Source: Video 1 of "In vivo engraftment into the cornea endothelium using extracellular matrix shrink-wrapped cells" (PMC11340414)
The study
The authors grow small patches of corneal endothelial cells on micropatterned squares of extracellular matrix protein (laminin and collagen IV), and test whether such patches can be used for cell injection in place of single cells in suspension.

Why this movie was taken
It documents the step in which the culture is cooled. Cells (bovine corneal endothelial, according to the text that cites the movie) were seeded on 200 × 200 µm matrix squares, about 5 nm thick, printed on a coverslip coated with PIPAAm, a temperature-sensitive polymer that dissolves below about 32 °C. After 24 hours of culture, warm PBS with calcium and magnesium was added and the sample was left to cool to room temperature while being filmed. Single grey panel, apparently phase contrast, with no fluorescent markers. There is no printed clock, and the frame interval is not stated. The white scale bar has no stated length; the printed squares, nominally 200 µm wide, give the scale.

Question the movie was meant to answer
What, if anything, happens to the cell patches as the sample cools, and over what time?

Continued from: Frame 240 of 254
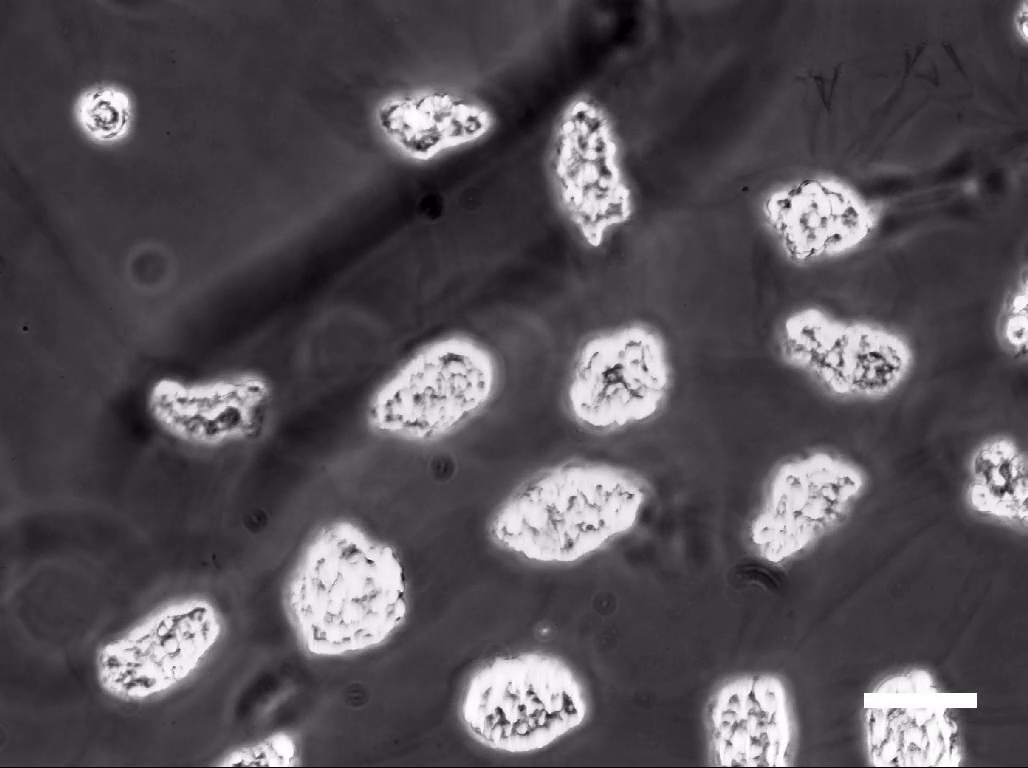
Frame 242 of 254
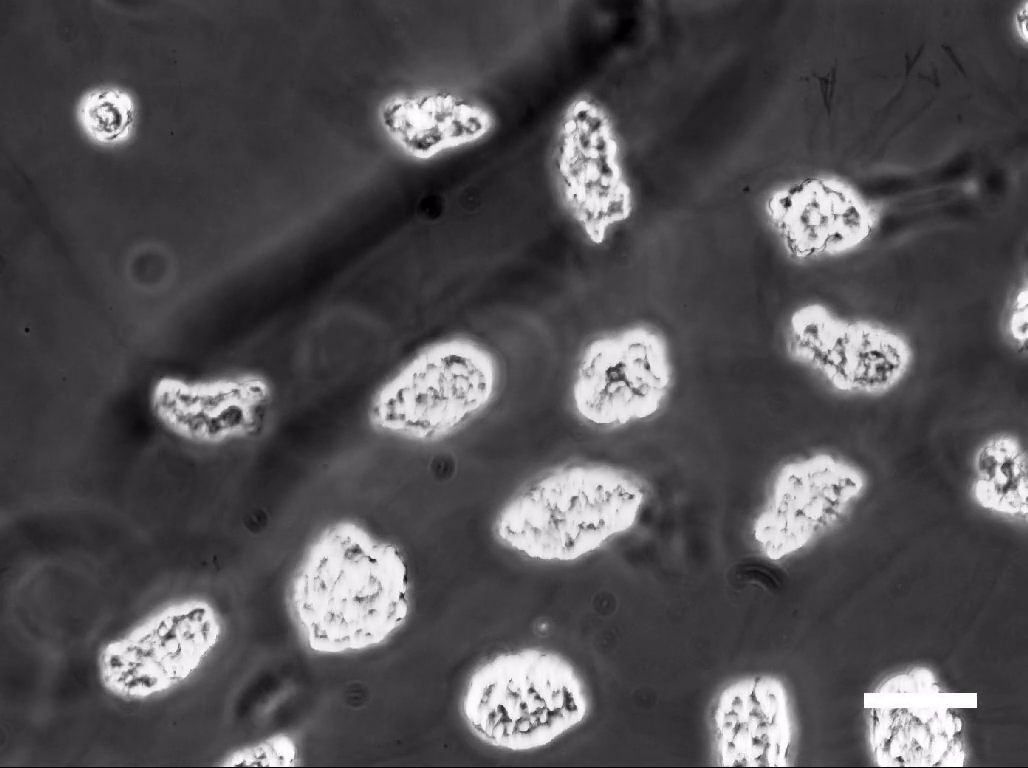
The patches continue to compact slightly as separate islands, and the last polymer links keep thinning. Several patches narrow by a few per cent around nearly fixed centres: the lower-central lens draws in its left end while its right point stays put, and the pointed lower tip of the tall upper patch shortens. With little matrix anchorage left to resist it, residual actomyosin tension probably drives this rounding. The fine strands at upper right lose more of their faint lower lengths, consistent with hydrated PIPAAm dispersing.

At frame 241 all the patches are displaced in the same direction, and nearly all of that shift reverses one frame later. The displacement is unequal, from about 7 to 13 µm, and differs between neighbours, so a rigid movement of the stage cannot explain it alone. A pulse of fluid, perhaps set off by a jolt, probably rocked the patches. Unequal rocking means that they are no longer held rigidly to one common surface, while the return suggests that they are still lightly tethered or that the fluid itself swung back. None drifts away or splits, so cell cohesion persists.

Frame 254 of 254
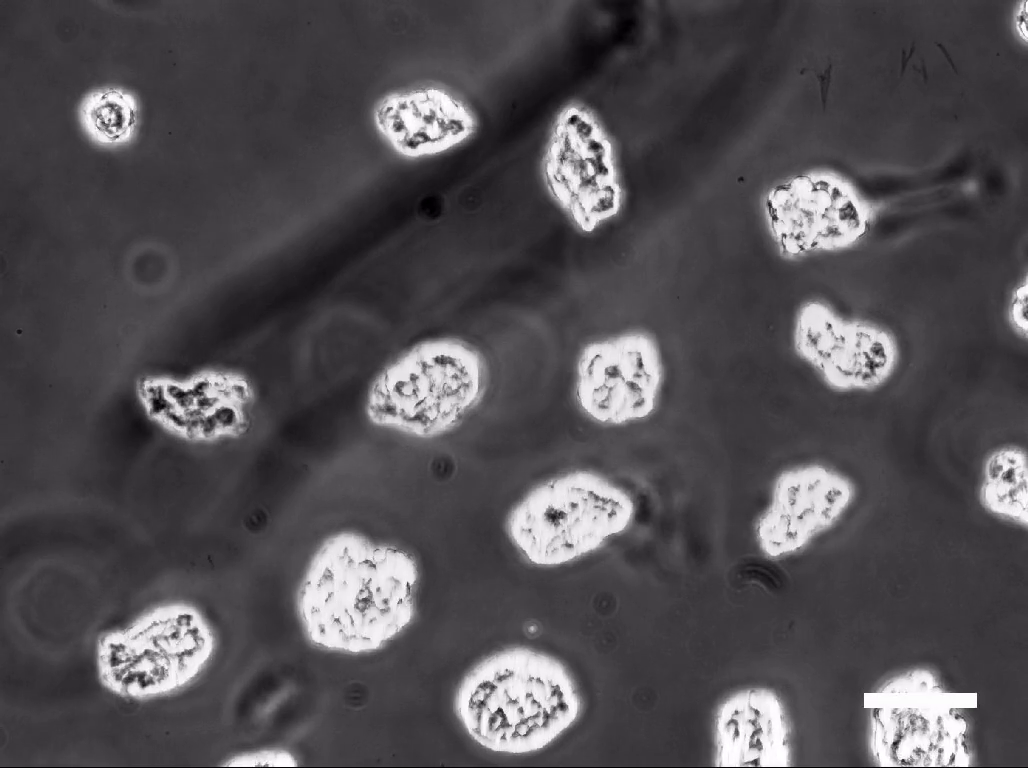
The patches end the recording as separate, cohesive clusters that still round up and now shift independently. Around frames 243 to 248 they rock to and fro again, by amounts that differ about twofold between patches, as expected of loose bodies in moving fluid. Afterwards the left-hand crescent and its upper neighbours end roughly 8 to 11 µm further outward, while the large lower-left patch ends about 8 µm inward. With almost no polymer linking them, these unequal displacements suggest weak residual contact or gentle flow, not pull through a shared network. Most patches still return near their positions in the same focal plane, so complete lift-off is still unproven.

The central lens loses roughly a sixth of its length and about a fifth of its projected area, probably through residual actomyosin contraction, though tilting could contribute. The tall upper patch shortens by about an eighth but widens slightly at nearly constant area, so it is rounding more than compacting. The upper-right strands fade to short stubs, as expected of dispersing PIPAAm.

Overall, cooling produced a long lag to about frame 137, rapid inward release, then network retraction and separation by about frame 240. Squares became thick, rounded clusters without visibly splitting, consistent with preserved junctions and retained matrix. Neither those molecules nor cell viability is shown directly, and the unstated frame interval prevents timing in minutes.

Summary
Corneal endothelial cells grip printed laminin and collagen IV, and cell-cell adhesion holds each patch together. While PIPAAm supports the matrix, that anchorage resists cellular tension. Up to about frame 137 the patches kept their square outlines, with only local shape changes and slowly brightening cell borders. The polymer then apparently hydrated and swelled. By frame 156 the lanes had wrinkled into folds and the patches were crumpling from their edges inward; by about frame 173 this reached the central patch's core. Losing the base probably let actomyosin tension thicken and round the sheets, though recoil of the matrix and the buckling film may have helped.

From about frame 169 the folds coupled the patches, and the linked network retracted, mainly downward and then, in a surge at frame 210 that died away by about 226, toward the lower right, while the lower row lagged. By frame 240 most links had faded and collective motion had nearly stopped. By frame 254 the patches were separate, thick clusters, many roughly half their original width, and none had visibly split.

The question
The movie answers this partly. It clearly shows what happens: after a long lag, cooling is followed by rapid loss of anchorage, contraction of flat squares into compact, cohesive clusters, and separation from their neighbours. Frames 1 and 62 show the anchored state, 156 and 176 the inward release, 214 the linked retraction, and 240 to 254 the separated clusters. The time course is clear only in frames: onset near 137, separation by about 240. Without a frame interval or temperature record, neither minutes nor the transition temperature can be read. Late in the movie, around frames 241 to 248, the clusters rock by unequal amounts and return, so they are loose, but complete lift-off remains unproven. Matrix retention, junction integrity and viability are not shown here either, although the paper's Video 2 shows labelled matrix carried with such a cluster. There is no uncooled control.

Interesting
First, the patches move as a coupled network before separating. This could mean that swollen PIPAAm transmits force between them and affects their final shape and spacing. I am confident of the coupling, moderately so that the film is polymer. Fluorescent PIPAAm, labelled matrix and cell-free squares would test it, and tracer beads would reveal flow.

Second, the sheets crumple before they narrow much, then keep compacting as the links vanish. Early buckling may be partly passive, with later rounding driven by actomyosin. In other work, released keratinocyte sheets shrank to 20–25% of their area, but still to 60–70% under blebbistatin (PMC3599259), and cell-free fibronectin strips shortened on release from PIPAAm (PMC5645409). I am moderately sure of two contributions. Blebbistatin or a ROCK inhibitor, with myosin imaging and cell-free squares, should separate them.

Third, the lowest-row mound was compact before cooling. It ended with about half its starting area, whereas the central patch fell to about a fifth of its square's, and the two ended similar in size. Cell packing may set a lower limit on cluster size. This rests on one mound, so confidence is low. Measuring volume and nuclear number by confocal imaging across many patches would test it.

